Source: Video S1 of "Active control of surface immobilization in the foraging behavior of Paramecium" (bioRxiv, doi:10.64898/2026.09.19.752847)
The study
The authors film the freshwater ciliate Paramecium tetraurelia, a single swimming cell that feeds on bacteria, and ask why and how it behaves as it does when it meets a surface. They use long-term tracking, drugs, mutant strains, high-speed imaging and flow measurements.

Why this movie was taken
It is part of the first, basic description of spontaneous behavior in the ordinary culture tube, before cells are moved to drops between glass slides. The cells are the homozygous strain 51, with no drug treatment described, grown in wheatgrass infusion with Klebsiella pneumoniae as food. A biofilm often forms at the top of the tube. This is a single-panel, grayscale transmitted-light view without fluorescent markers; the small elongated bodies are paramecia. The frames carry no labels, so which dark area is biofilm, tube wall or liquid edge is not stated. Magnification, scale, frame interval and duration are not given for this movie.

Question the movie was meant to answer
What do individual paramecia do over time at and near the surfaces in their culture tube, including the biofilm?

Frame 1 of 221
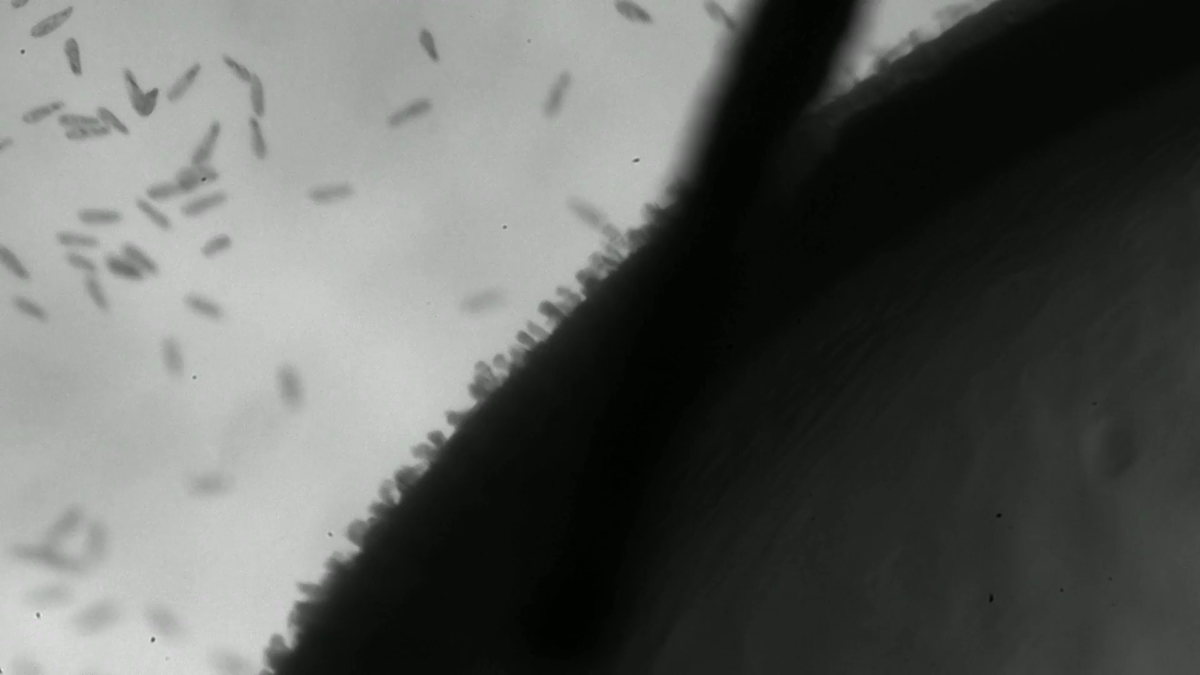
Each of these *Paramecium tetraurelia* is a single cell driven by thousands of beating cilia, while cilia of the oral groove sweep bacteria toward the cell mouth. Earlier work showed that contact at the front opens mechanosensitive channels and depolarizes the membrane. Calcium then enters the cilia and reverses their beat, so the cell backs up and turns: the avoiding reaction. Paramecia can also do the opposite, resting against a surface with the touching cilia stilled while the oral cilia keep drawing in food [PMC8208649]. The experiment asks which behavior undisturbed cells choose at the surfaces of their own culture tube, and for how long.

The population is already split between two places. Dozens of cells lie scattered at mixed orientations and depths, loosely gathered away from the dark boundary, either suspended or against a transparent surface. Along that boundary, short bodies crowd side by side into a fringe, many with one end projecting into the liquid. These are probably paramecia settled against the edge, packed far more densely than the scattered cells, although lobes of biofilm could contribute. Food bacteria there would be a plausible reason to stay, but whether the edge is biofilm, wall or meniscus is unknown. One frame cannot separate attached cells from brief visitors, nor swimmers from resting cells; persistence will tell.

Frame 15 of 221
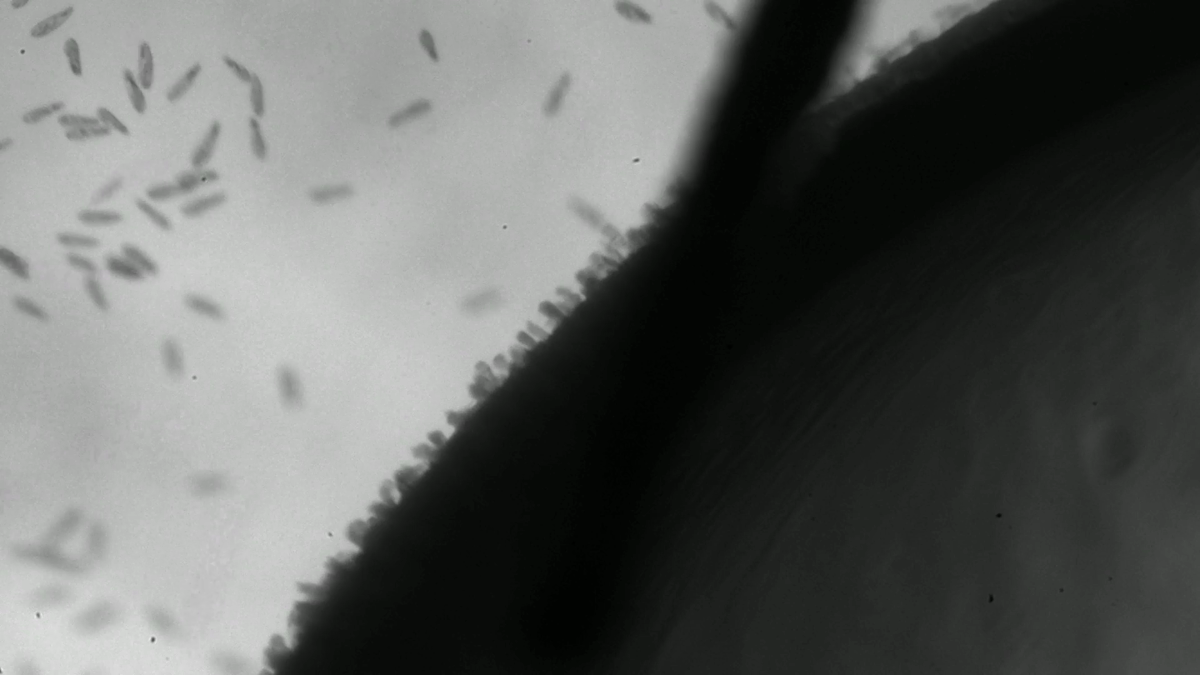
Most of these paramecia are holding still. Dozens keep the same position and angle throughout, whereas unattached cells should swim, drift or sink. They are probably resting on a transparent surface, perhaps the curved tube wall, which would explain their different focus. The fringe is equally unchanged, as expected of settled cells, though biofilm lobes would also persist.

Three cells differ. One swims across the group for about five body lengths, without visible backing up, and its neighbors stay put. At typical swimming speeds that takes under a second, so this rest may be only briefly tested so far. A second, sharply focused cell starts nearly end-on beside a resting neighbor and swims slowly forward past it for about one body length, lengthening as it levels out. In the last two frames it reverses and slides rear end first by about a third of a body length, faster than it had advanced. Its body cilia have therefore probably just reversed their beat, the first step of an avoiding reaction, although no obstacle is visible at its front. A third, blurred cell creeps and turns slowly. The still cells have probably lost effective propulsion locally, although stalling or death is not yet excluded.

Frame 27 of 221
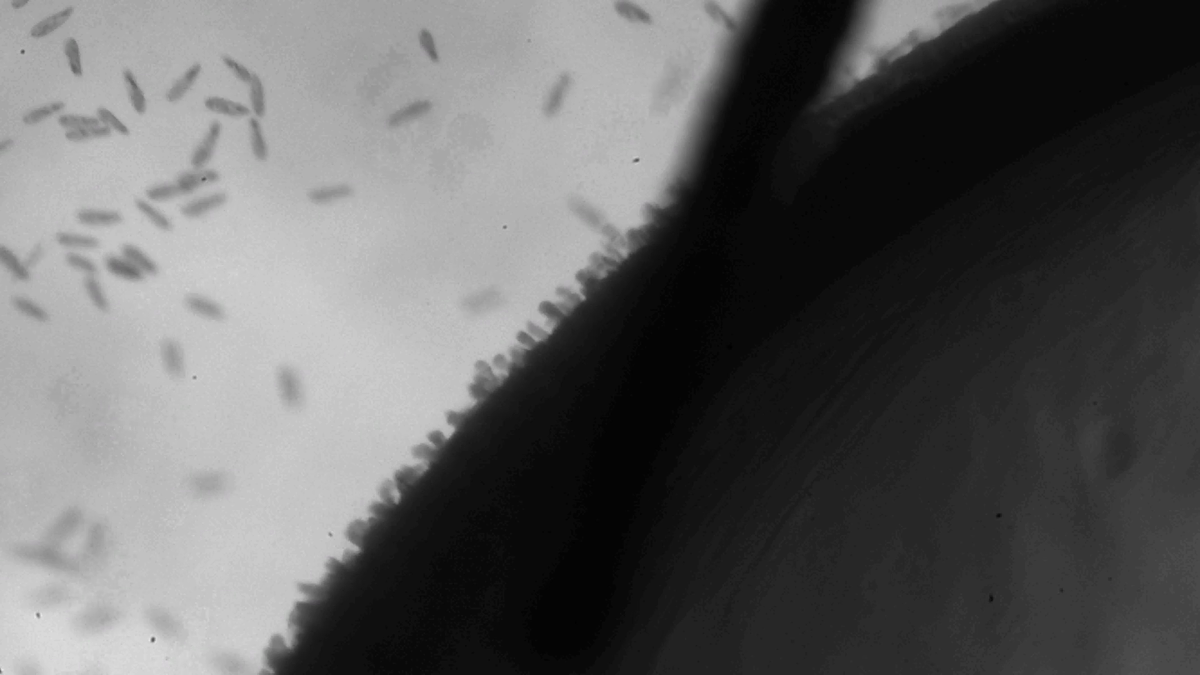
One cell completes what looks like an avoiding reaction among resting cells that stay put. The cell that had just begun to slide backward keeps backing for about another half body length, until its rear overlaps the resting neighbor. Its front end then sweeps through roughly 100 degrees while the rear stays nearly in place, and it swims off forward on the new course for about one and a half body lengths, past another resting cell toward a touching pair. Backing, pivoting about the rear and leaving in a new direction are the classic sequence produced by a calcium-driven ciliary reversal and its recovery. What set it off is not visible: the front pointed into clear liquid when it reversed, so this could be an unseen surface or one of the spontaneous reactions known in this species [PMC10206458]. The neighbor its rear overlaps does not move.

The blurred creeper slides steadily about two body lengths past settled neighbors, and another defocused cell swims in from the field edge beside the dark bar, covering about two body lengths. None visibly dislodges a resting cell, which fits real holding rather than loose suspension. The fringe is unchanged.

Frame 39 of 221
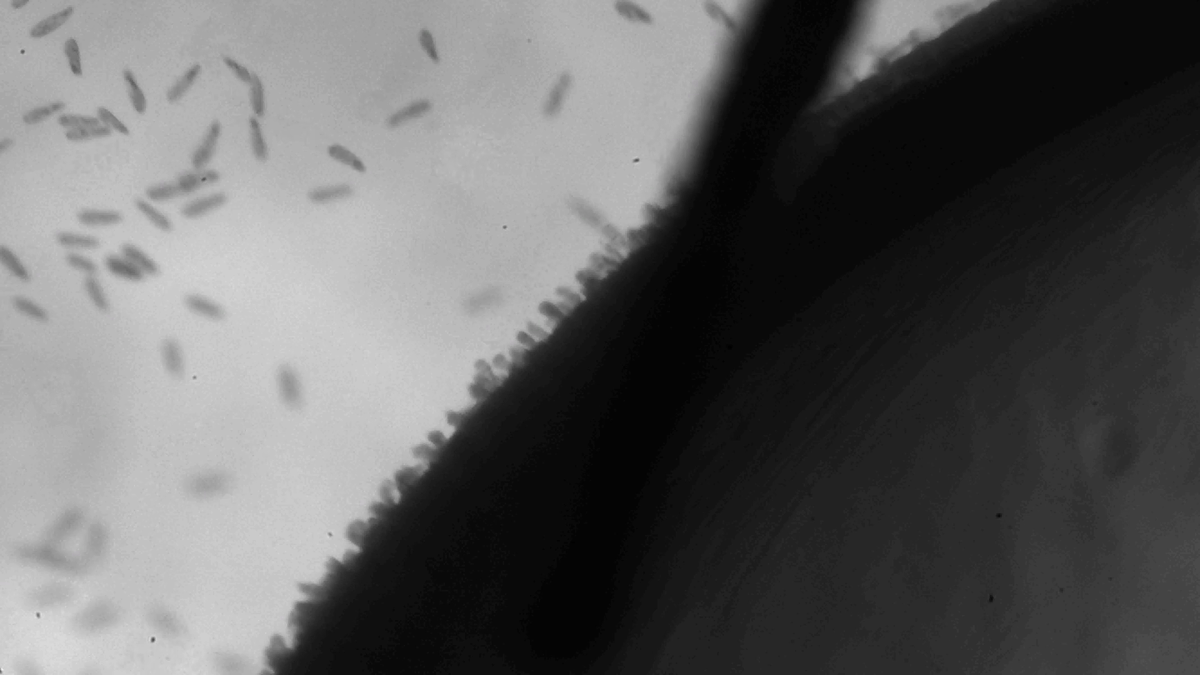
The roaming cell keeps exploring on its new course instead of joining the resting cells. It crosses the junction of the touching pair and continues until it is nearly three body lengths beyond where it began, out into sparser territory. Its speed stays nearly constant throughout, including while it overlaps the pair, and its heading bends gently, with the long axis following the path. There is no pause, backing or abrupt turn, so a second full ciliary reversal is unlikely. It could have slid over the pair at a slightly different depth without any real front-end contact, so this does not show that it ignores touch.

The steady glide shows that its propulsive cilia have recovered a balanced forward beat after the avoiding reaction, and it now swims about twice as fast as it did before reversing. The pair stays in place, as do the other settled cells and the fringe, consistent with firm holding. The defocused cell glides on beside the dark bar and disappears at its margin, probably behind it. So proximity to resting cells is not enough to make a mover stop.

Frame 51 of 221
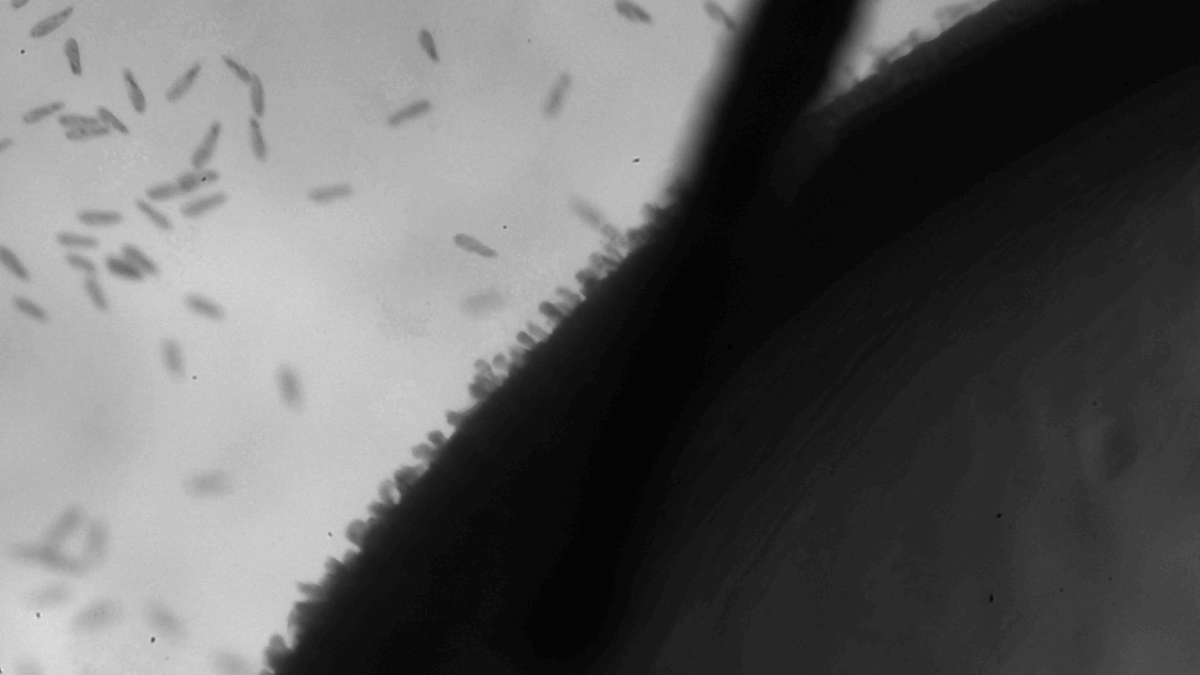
The roaming cell keeps up forward propulsion and now heads toward the crowded fringe. It covers about three and a half body lengths at nearly constant speed, without stopping or backing up, so its body cilia probably kept beating forward with no large calcium-driven reversal. Its path steepens slightly, then flattens, and its long axis swings the same way. That gentle S could be part of the shallow helix paramecia are known to swim in, or simply a slow change in steering.

The cell passes within a body length of a resting neighbor and does not slow. It stays sharply focused while that neighbor and others nearby are blurred, so it is probably swimming at a different depth rather than gliding along their surface. This strengthens the doubt about whether it touched the earlier pair.

The resting cells and fringe hold their places. The rover has not reached the fringe, so its response there is still untested.

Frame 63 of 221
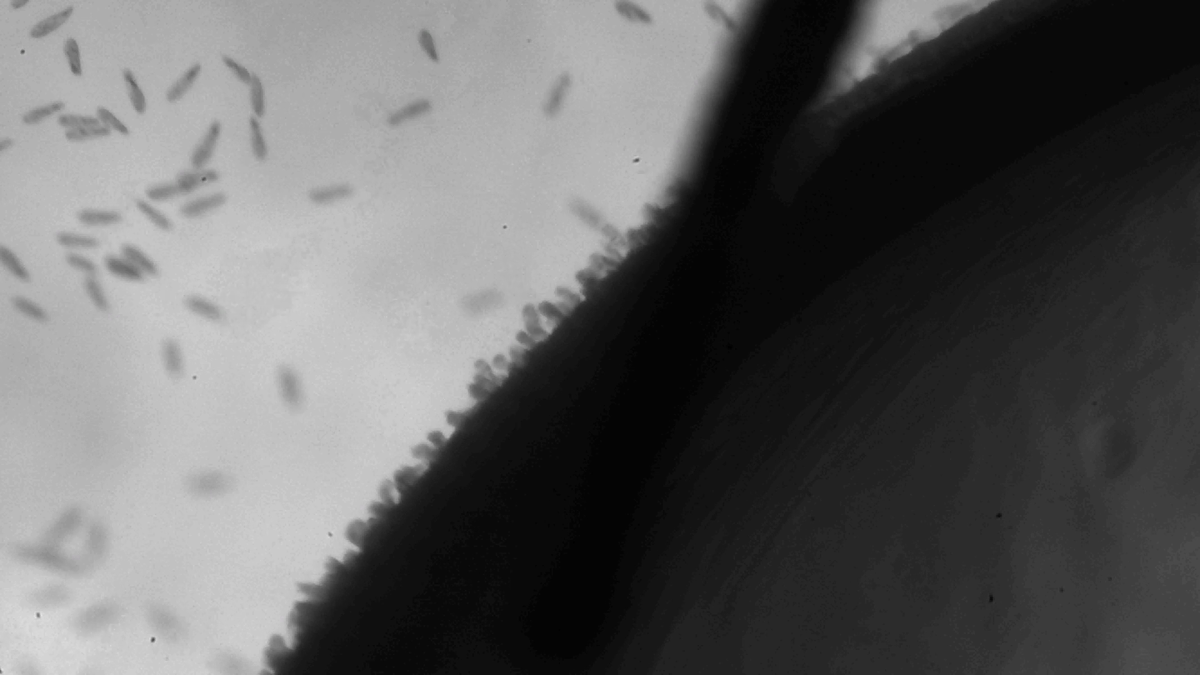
The roaming cell reaches the fringe and goes in without backing away. About a body length short of the edge it slows to roughly half its speed and swings its long axis from oblique to steeply toward the boundary. It then picks up again and pushes its leading end in among the settled bodies. A full ciliary reversal should have driven it backward, so none probably occurred. A smaller depolarization, which in earlier work slows and redirects the forward beat without reversing it, could explain the slow turn. Because that turn precedes visible contact, its cause could be spontaneous steering, feeding currents from its neighbors, or an unseen film.

The former swimmer now looks much like its fringe neighbors, short with its rear end projecting. That strongly supports the fringe being largely paramecia, pointed inward at the edge. Arrival is not yet attachment, since it was still advancing. The other cells hold still.

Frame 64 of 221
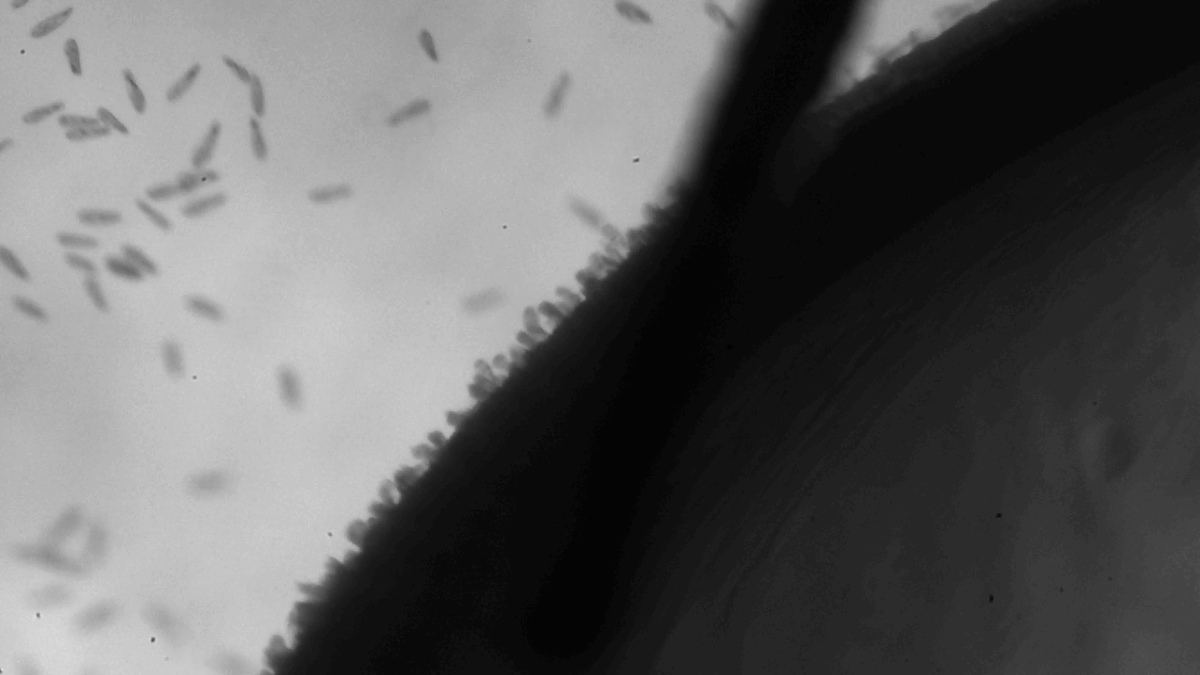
The system does not visibly change over this single-frame step. The resting paramecia keep their positions and angles, including the touching pairs and the blurred cells nearer the fringe, and no new swimmer crosses the group. The fringe cells also keep their places, and none can be seen backing out into the liquid, so the newly arrived rover gives no sign of an avoiding reaction.

That is weak evidence about the rover. A calcium-driven reversal is known to begin within a fraction of a second of front-end contact, but the time between frames is unknown, so one step may be too short to reveal a retreat or to tell stopping from slow advance. Whether the rover's cilia have begun to still against the edge therefore remains open. It would have to hold its place among its neighbors over many more frames to count as settled.

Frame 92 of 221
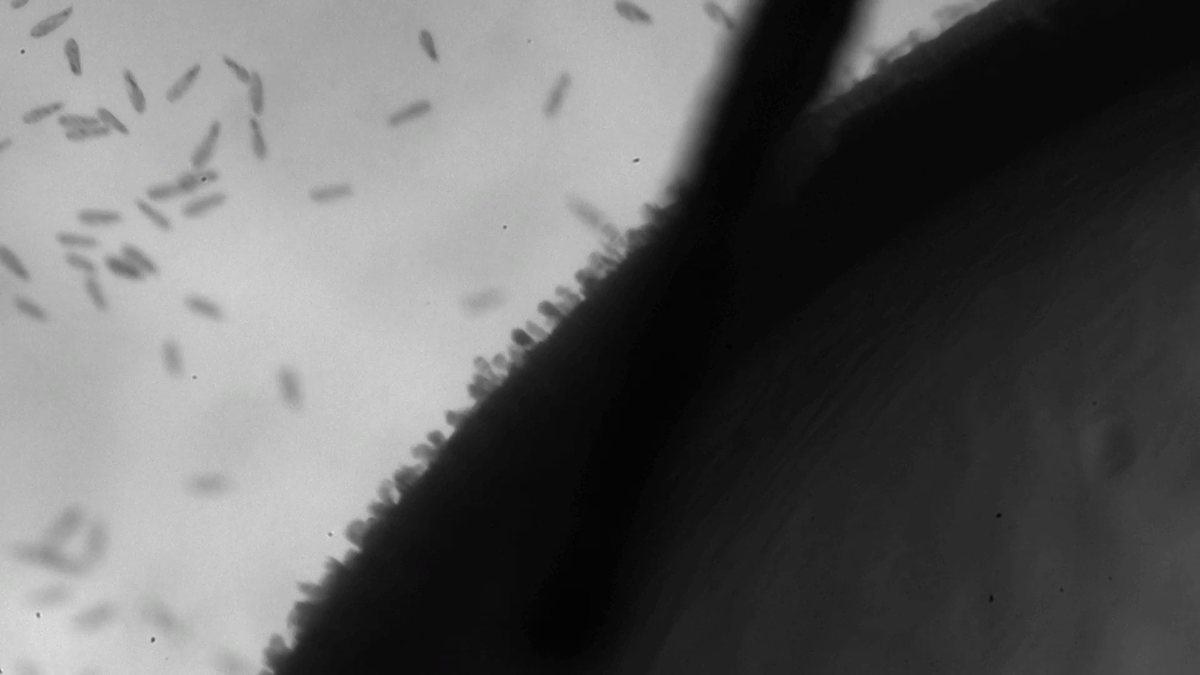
The newcomer probes the fringe but does not settle. After a brief stop with its front among the neighbors, it slides straight back by less than a fifth of a body length, then tips until its long axis points nearly along the line of sight, so it looks compact, round and dark. It stays that way for many frames while shifting about half a body length sideways along the edge and slowly leaning over, ending on top of a fringe neighbor.

It earlier covered about three and a half body lengths in 12 frames, so travel has dropped sharply over these 28. The small backing followed by a swing of the body could be a weak avoiding reaction, in which the cilia reverse only briefly or incompletely. Neighbors blocking its thrust, or cilia held or stilled at the touching end while the rest keep beating, could also swing it this way. Compared with its earlier retreat in the liquid, this backing is slight and the cell stays at the edge.

Its fringe neighbors and the resting cells barely move, so attachment there appears stable, whereas the newcomer is still actively turning.

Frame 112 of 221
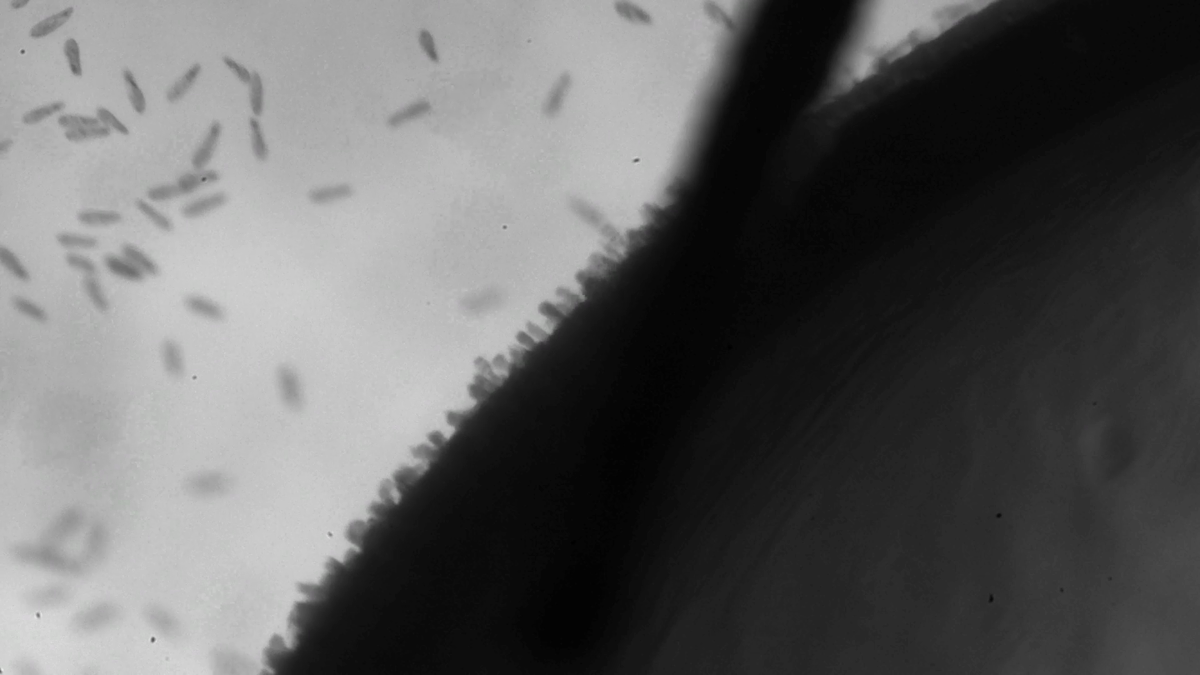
The newcomer gives up its place and glides along the fringe instead of fitting into it. Early in the interval it lies down from its compact, end-on posture, so that its body lengthens along the edge, and then it slides over its neighbors toward the dark bar. It covers about one and a half body lengths in roughly eight frames, slower than its free swimming, with its long axis along the path and no backing. Its body cilia have therefore probably returned to a forward beat, with drag or guidance from the crowded edge keeping it close; paramecia are known to slide along surfaces in this way [PMC6284593]. The cells it passes over look the same once it has gone, so they are held firmly enough to resist it.

It then sinks among fringe bodies farther along and can no longer be separated from them. A darkening appears just ahead on the same line, probably the same cell passing behind or between neighbors, although a neighbor pushed aside is possible. Contact with the crowded edge thus did not hold this cell.

Away from this spot, the resting cells keep their positions and angles, even the loose ones with no neighbor beside them. Holding still therefore does not require crowding and is probably each cell's own attachment to the surface.

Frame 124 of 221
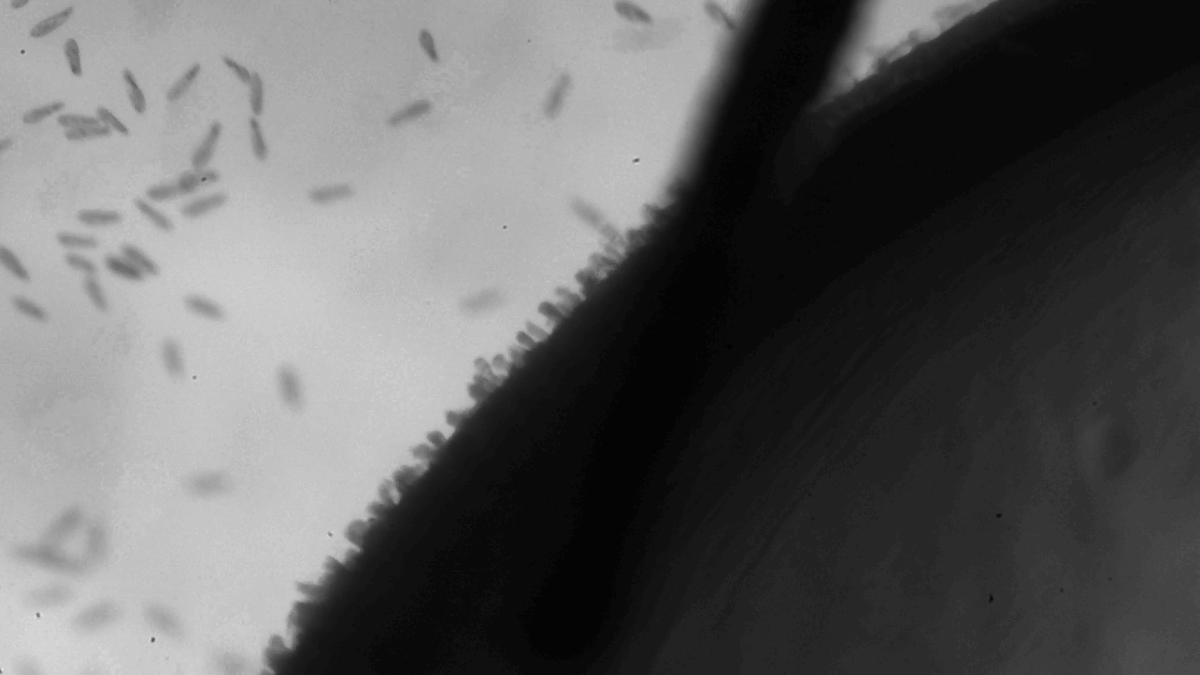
The resting state holds among the scattered paramecia, and the fringe cells where the rover first entered are back to their former outline. Farther toward the dark bar, a dark body, probably the rover, shifts about half a body length more along the edge and then vanishes among or behind the fringe. The neighbors it passes change in outline and then look nearly as before. It has therefore not been seen to settle, and its final fate is hidden.

The clear mover in the liquid is a strongly defocused cell, which appears from beside the dark bar and glides about a body length or slightly more toward a sharply focused resting cell. It does so steadily, with no backing or sharp turn, far more slowly than the early swimmer. Weak forward ciliary thrust or passive drift could both explain this. Its blur puts it at another depth, so closeness to the resting cell need not mean contact. It might be the cell lost near the bar earlier, which would favor concealment there over lasting attachment. The resting cell does not respond.

